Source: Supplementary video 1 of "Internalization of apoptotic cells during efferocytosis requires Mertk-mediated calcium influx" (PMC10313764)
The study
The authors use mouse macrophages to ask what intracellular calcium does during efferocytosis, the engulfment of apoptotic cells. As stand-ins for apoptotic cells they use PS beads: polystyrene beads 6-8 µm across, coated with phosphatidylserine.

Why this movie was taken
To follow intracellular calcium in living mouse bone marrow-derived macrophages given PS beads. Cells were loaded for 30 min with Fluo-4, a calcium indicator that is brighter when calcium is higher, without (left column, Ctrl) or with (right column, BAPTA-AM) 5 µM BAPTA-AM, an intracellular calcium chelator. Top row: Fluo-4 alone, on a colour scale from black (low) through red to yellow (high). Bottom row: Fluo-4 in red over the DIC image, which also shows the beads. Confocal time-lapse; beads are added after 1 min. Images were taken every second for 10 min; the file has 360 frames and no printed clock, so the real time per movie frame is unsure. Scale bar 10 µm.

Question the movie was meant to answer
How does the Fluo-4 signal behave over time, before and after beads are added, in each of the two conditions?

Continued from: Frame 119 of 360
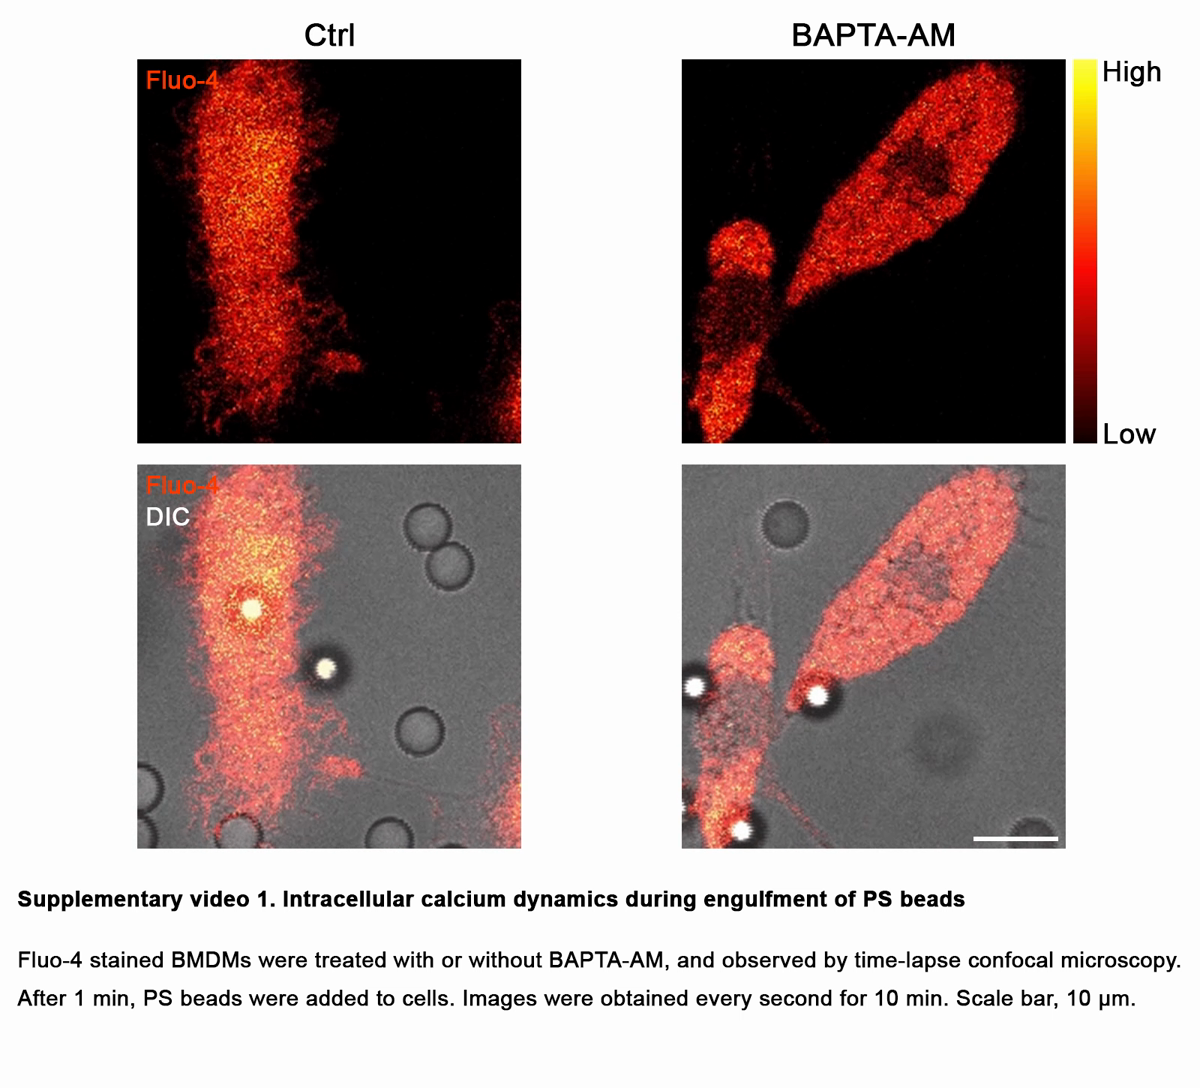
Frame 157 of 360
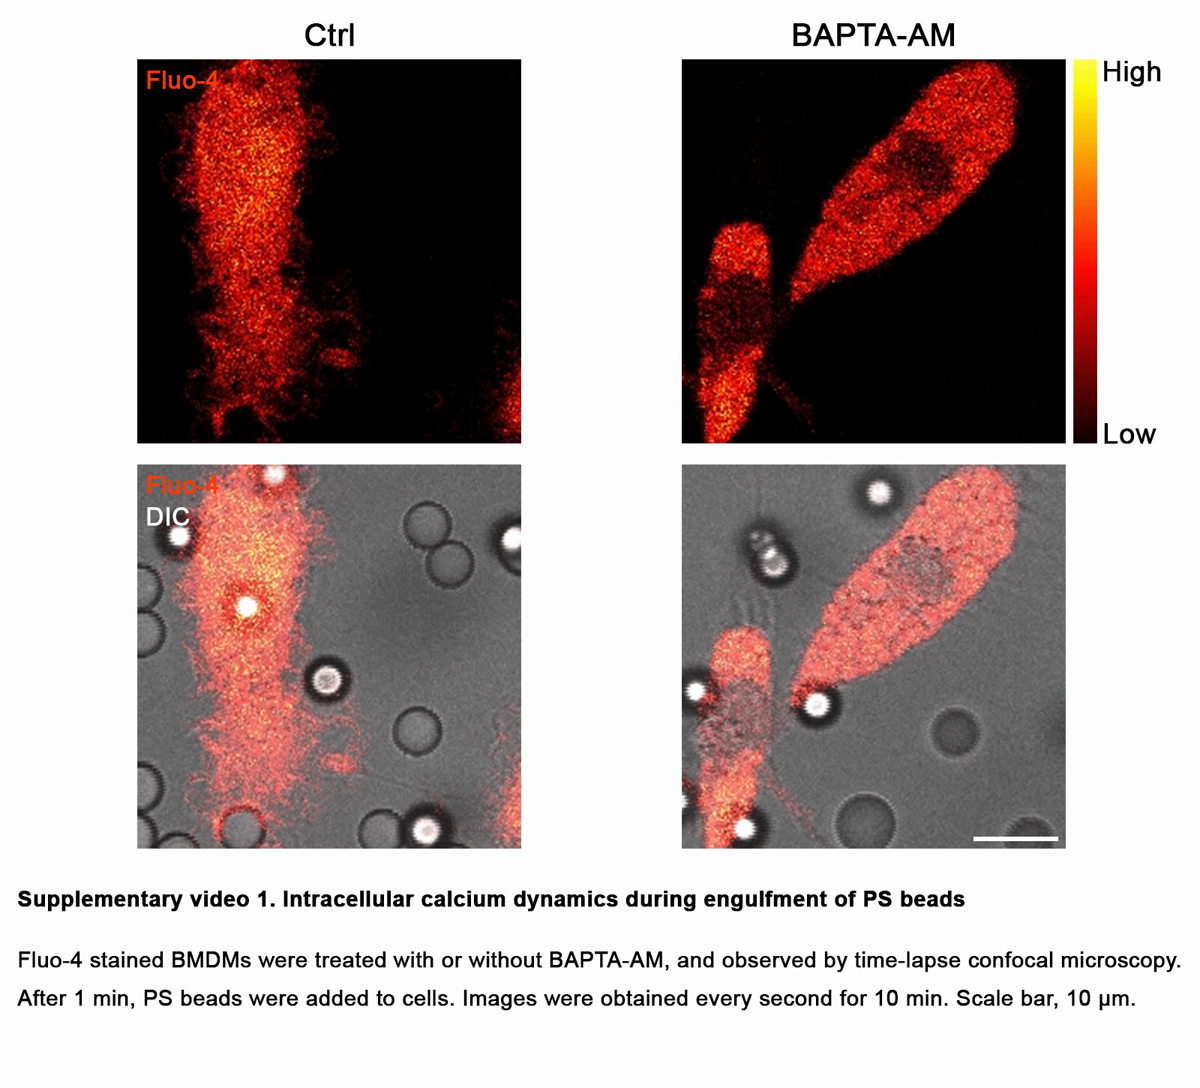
The control macrophage is wrapping the bead at its frayed end. The shallow notch already there when the interval begins deepens into a round hollow where the bead excludes cytoplasm, bordered by a more continuous Fluo-4-filled arc with one flank thicker than the other. Actin-driven membrane extension around the target would produce this cup, although a thin margin simply draping against the bead could look similar. The brighter flank looks like more dye-filled cytoplasm rather than a calcium hotspot, so any calcium signal needed here is either too small to see or not confined to the cup.

Calcium beyond the first bead stays raised and declines slowly, while the half nearer the frayed end falls faster. Two more beads come to lie at the cell's side and broad end without a second rise, so new contacts do not retrigger the signal; stores may not have refilled, or these beads may be only loosely bound. The first bead still sits high, with no sign of completed uptake.

The BAPTA-loaded cells keep their beads, yet show no sustained Fluo-4 increase and no clear cup, consistent with buffering.

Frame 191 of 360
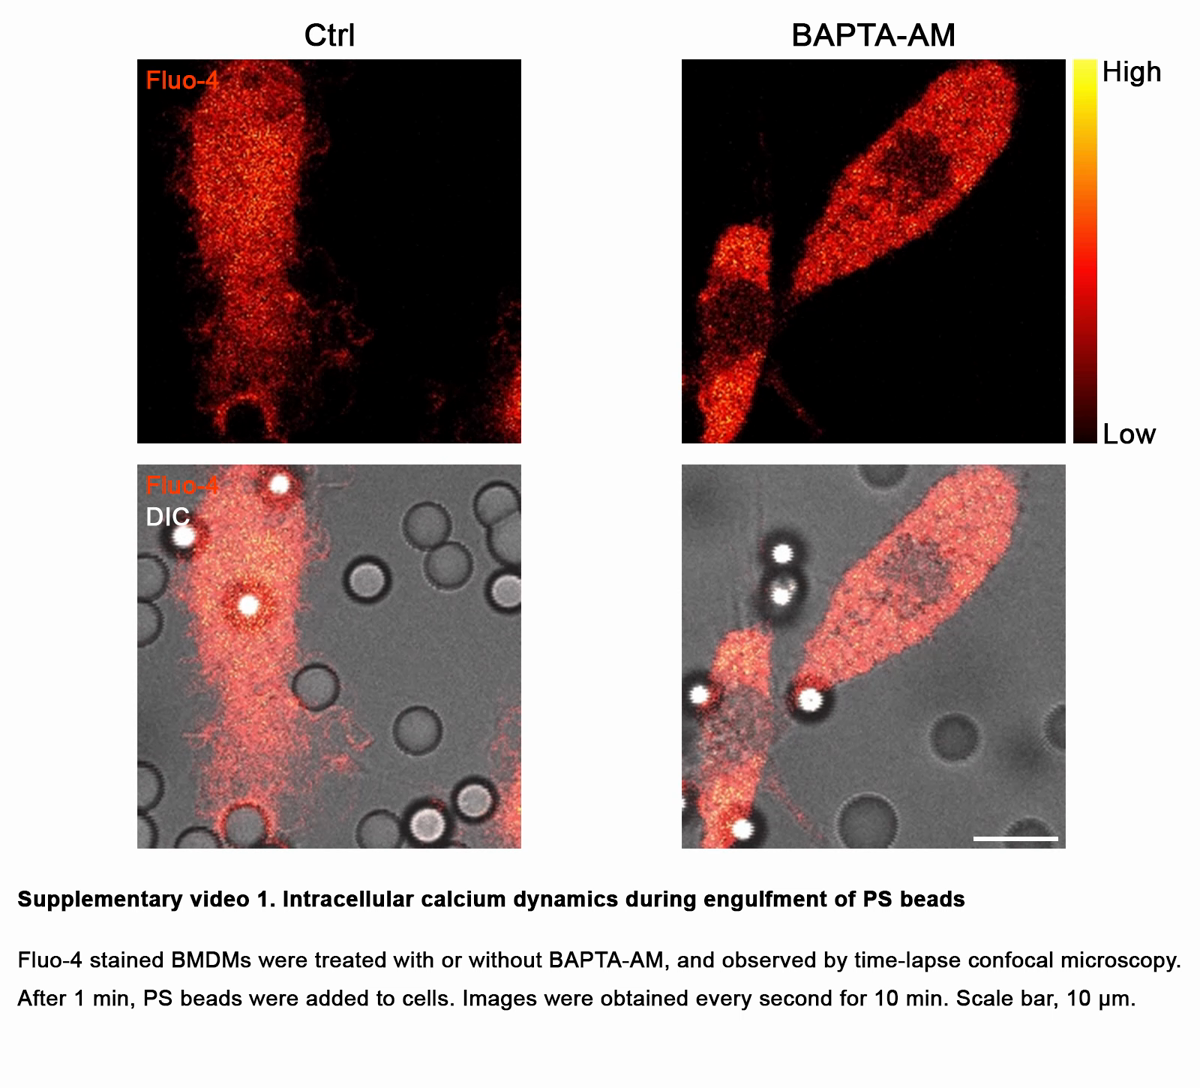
The control macrophage is advancing its cup around the bead at its frayed end while calcium in the cell body eases back. The arc of Fluo-4-filled cytoplasm becomes thicker and more continuous along the bead's cell-facing side, with arms down its flanks, and the bead-shaped gap deepens. This strengthens the case for actin-driven wrapping over simple draping, but the far side is not visibly enclosed. The arc now stands out against the dimmer cytoplasm around it; a small local calcium rise or simply more dye-filled cytoplasm could explain this.

Fluo-4 in the body fades gradually but stays above the frayed end, consistent with pumps gaining on release or entry. General bleaching is unlikely, because the BAPTA-loaded cells hold their brightness; local thinning may add to the faster fading toward the frayed end. Cup growth therefore needs no second cell-wide rise here. Another bead sinks and shifts against the cell's waist, where the margin becomes concave, without an evident calcium response.

The BAPTA-loaded cells keep their beads but remain flat and form no clear cup, which fits buffering; their beads still sit high, so weaker engagement could also contribute.

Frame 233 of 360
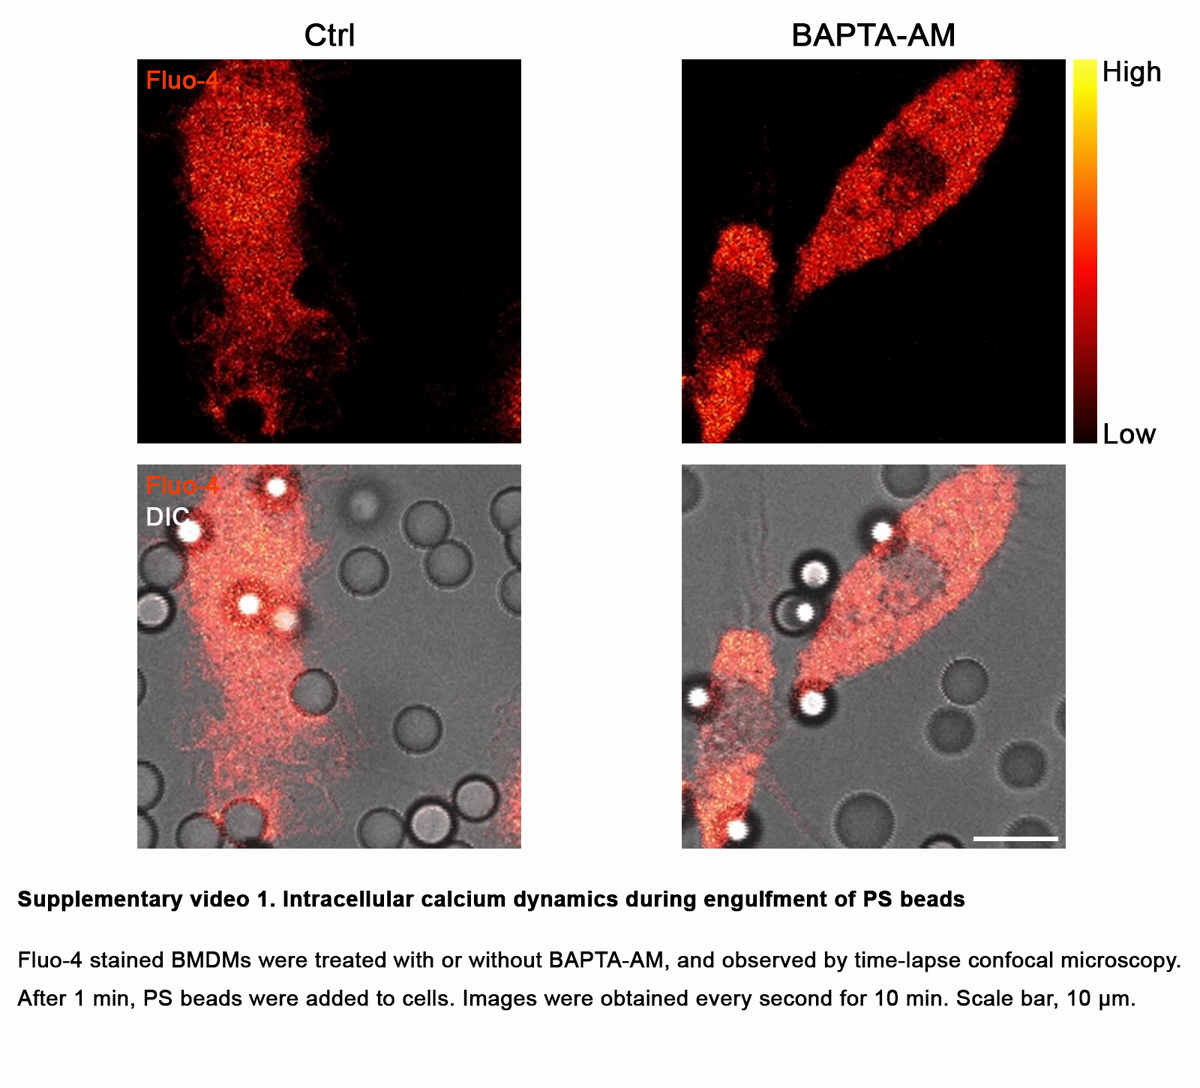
The control macrophage is extending its wrapping of the bead at its frayed end and probably starting a second cup at its waist, with no new calcium spike. At the frayed end, Fluo-4-filled cytoplasm spreads farther down the bead's flanks, although full closure is not visible. At the waist, the hollow against the resting bead deepens and an arm of cytoplasm reaches around its side toward the frayed end, so this contact now looks more like active actin-driven wrapping than passive contact. Fluo-4 in the body becomes slightly lower and more even, consistent with continued calcium clearance; the steady BAPTA-loaded cells argue against bleaching. The thin side process fades into the ruffled margin. A further bead arrives beside the first only at the end, too late to judge a response.

In the BAPTA-loaded field, two beads move steadily toward the larger cell's flank, perhaps rolling or tethered by fine processes, and another lands on it and shifts to its margin. Bead contact is therefore increasing, yet neither cell brightens or forms a clear cup. This fits calcium buffering and perhaps impaired engulfment, though the newest contacts are brief.

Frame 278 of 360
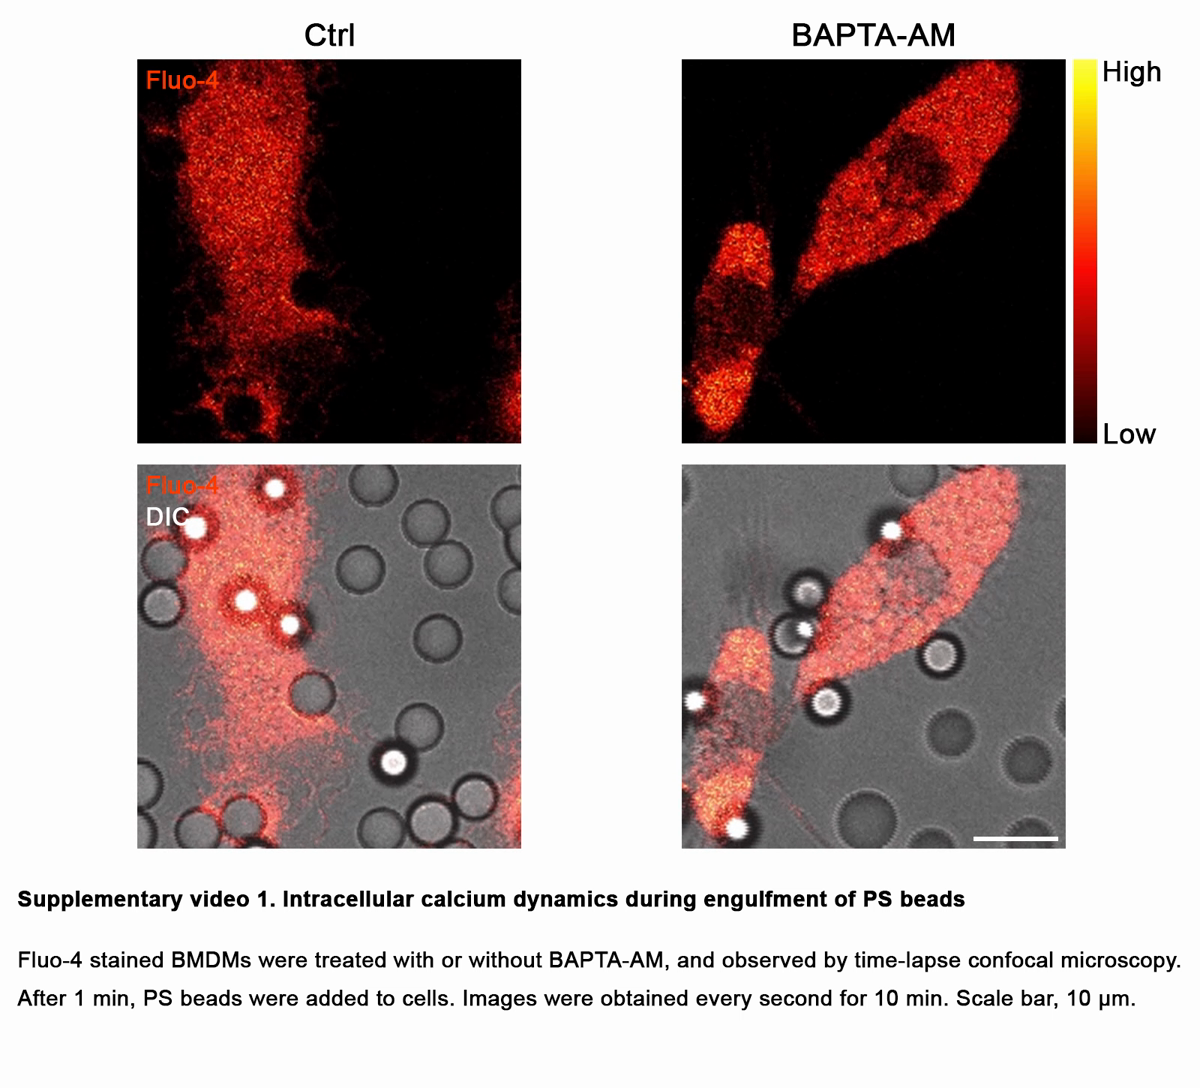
The control macrophage keeps advancing both cups and begins a third, without another calcium rise. At the frayed end, Fluo-4-filled cytoplasm now borders more of the bead's circumference and a thin arm reaches toward a neighbouring bead, though a complete seal is not visible and one optical section could not prove internalisation. At the waist, the arm around the bead becomes brighter and better defined. Along the side of the broad end, a settled bead presses a hollow into the margin, and near the end of the interval a Fluo-4-filled arm appears along one of its flanks. The body stays near its recent level and the cytoplasm between the first two cups changes little, so engulfment apparently continues after the early elevation has largely eased.

The BAPTA-loaded cells remain flat and still form no clear cup. A bead comes to lie closer to the larger cell's free flank, while the bead at its tip moves outward and sinks, suggesting weak attachment. Dark, rounded contours in this cell's cytoplasm are probably organelles or vacuoles, too small for beads. The smaller cell's far end rounds up, so it can still change shape, and its overlying bead shows no wrapping. Impaired uptake under buffering fits, but contact geometry also differs.

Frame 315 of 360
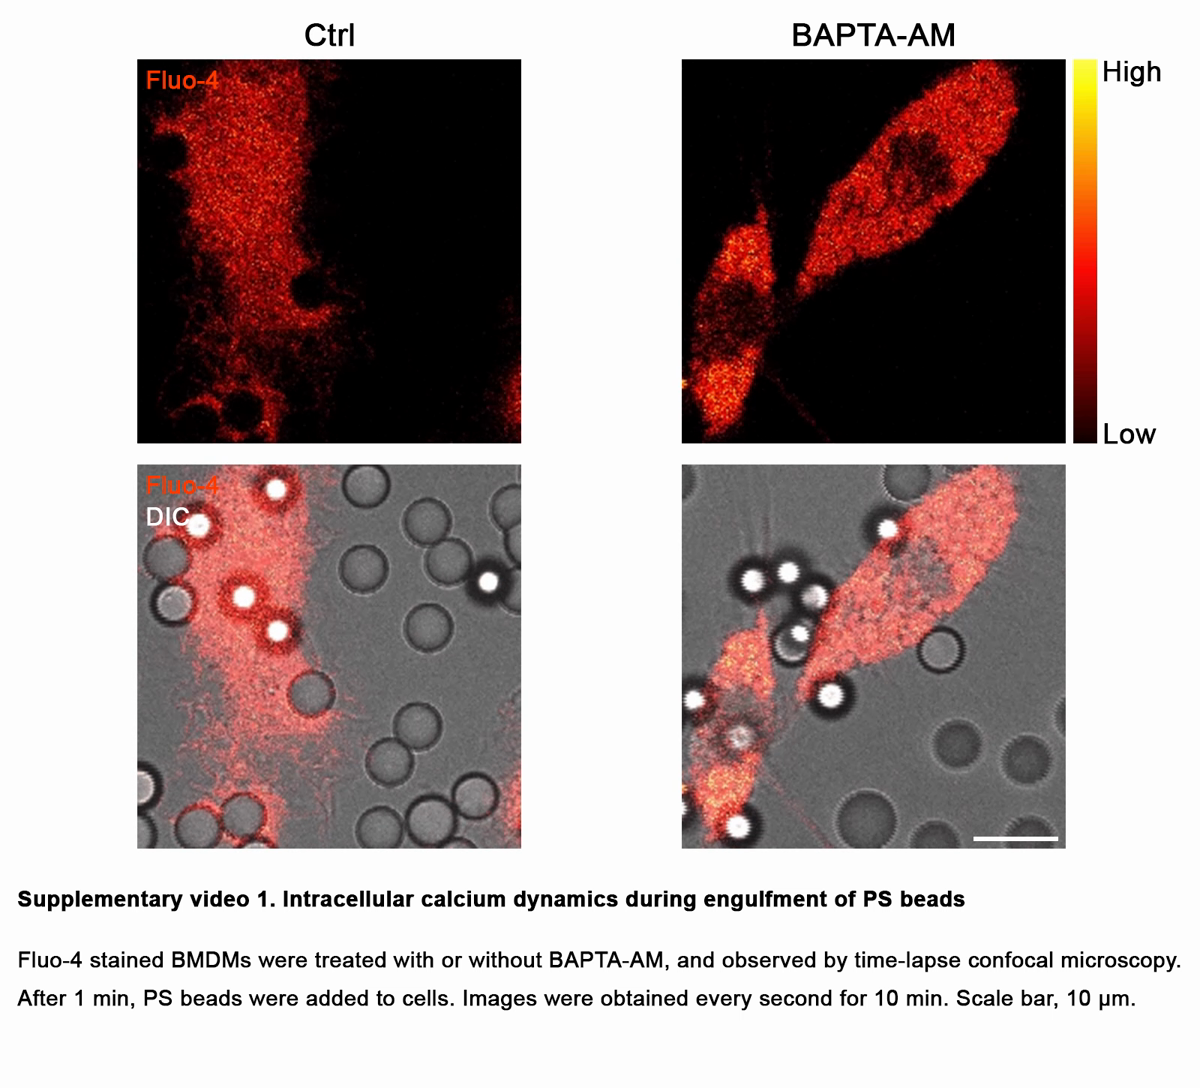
The control macrophage is advancing its third cup, again without a new calcium spike. Along the side of its broad end, the hollow around the settled bead deepens, the first arm thickens and a second appears on the opposite flank, so cytoplasm now grips the bead from both sides. At the frayed end, thin cytoplasm curves farther over the neighbouring bead, so the cell is engaging several targets at once. The waist cup persists but does not close, and its arm even looks slightly shorter. Body Fluo-4 eases a little further, from clearance or thinning as the cell spreads around beads, and the cytoplasm between the waist and frayed-end cups dims more, which favours thinning there.

The BAPTA-loaded smaller cell shows a thin process from its near tip more clearly, beside beads that have just gathered between the two cells. A faint strand was already there, so it may be filling with cytoplasm or coming into focus. Another bead lands over this cell's nucleus. Neither cell's Fluo-4 rises or outlines a cup. Buffered cells therefore keep protrusions and collect beads, which would suit a block after binding, though the newest contacts are brief.

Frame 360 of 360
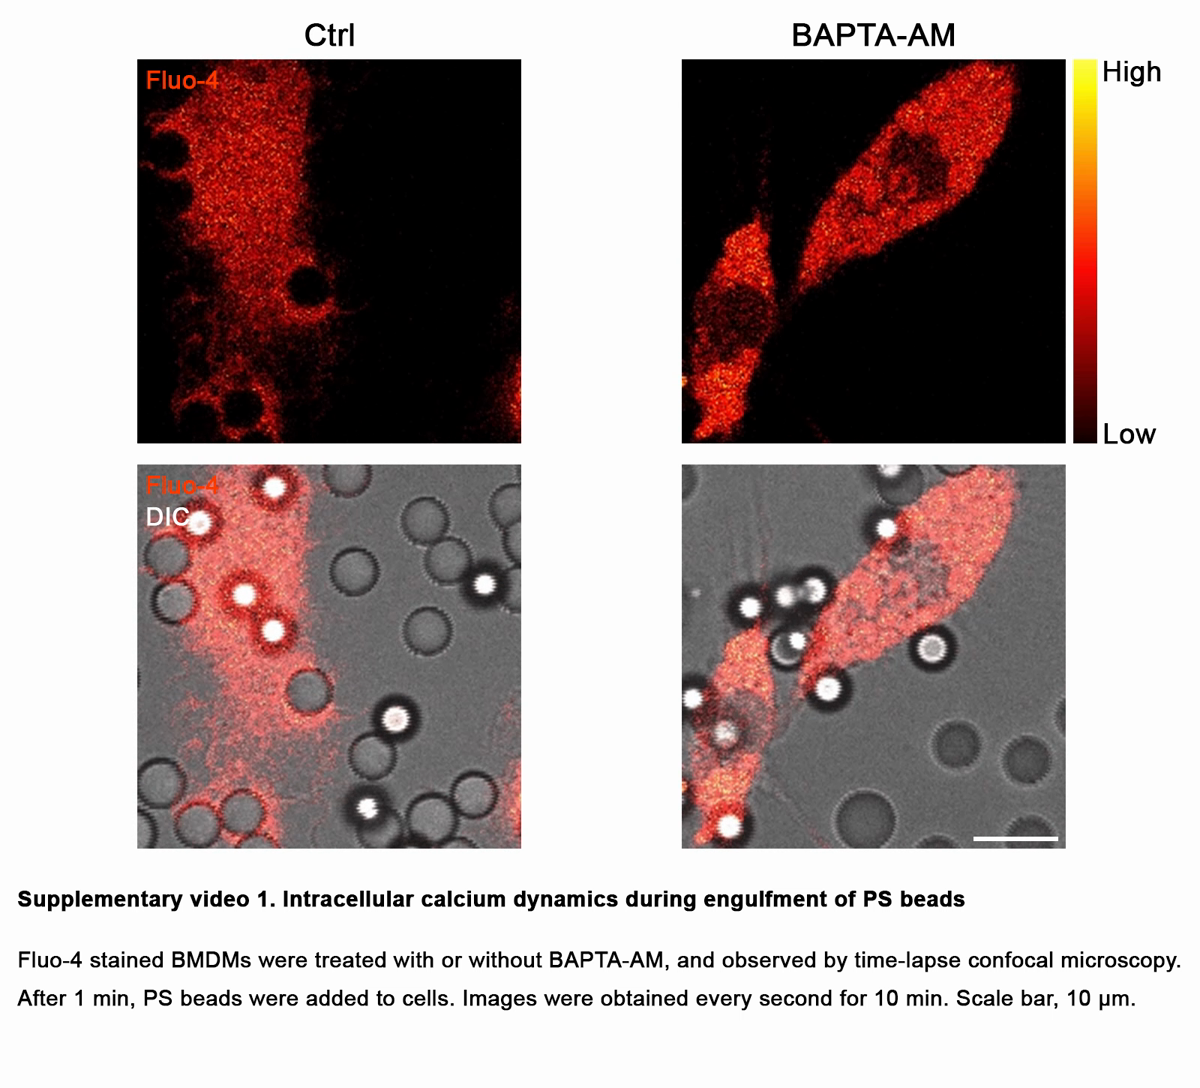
The control macrophage is still extending its phagocytic cups as the movie ends, without a second calcium rise. At the waist, Fluo-4-filled cytoplasm now curves around both sides of the bead, so the arm's earlier shortening was not a lasting retreat. At the broad end, thin arms reach farther around the side bead and the notch beside its neighbour is clearer; both frayed-end beads remain partly bordered. Actin-driven advance probably continues, but none is demonstrably sealed, and the beads over the body still sit high.

The BAPTA-loaded cells hold the level they reached early in the movie and outline no cup. Yet the bead at the larger cell's free flank moves slightly inward and upward, perhaps pulled by the cell, while beads between the cells draw together. Binding and some bead handling may therefore survive. The larger cell's internal contours sharpen, from vacuole remodelling or a focus shift.

Overall, the control shows a clear cell-wide rise after bead arrival, to a little over twice its starting level, then a slow decline back to about its level just before the steep rise; BAPTA-loaded cells show only an early drift that stops before that rise steepens. This supports buffering, but with so few cells it cannot prove that calcium drives uptake.

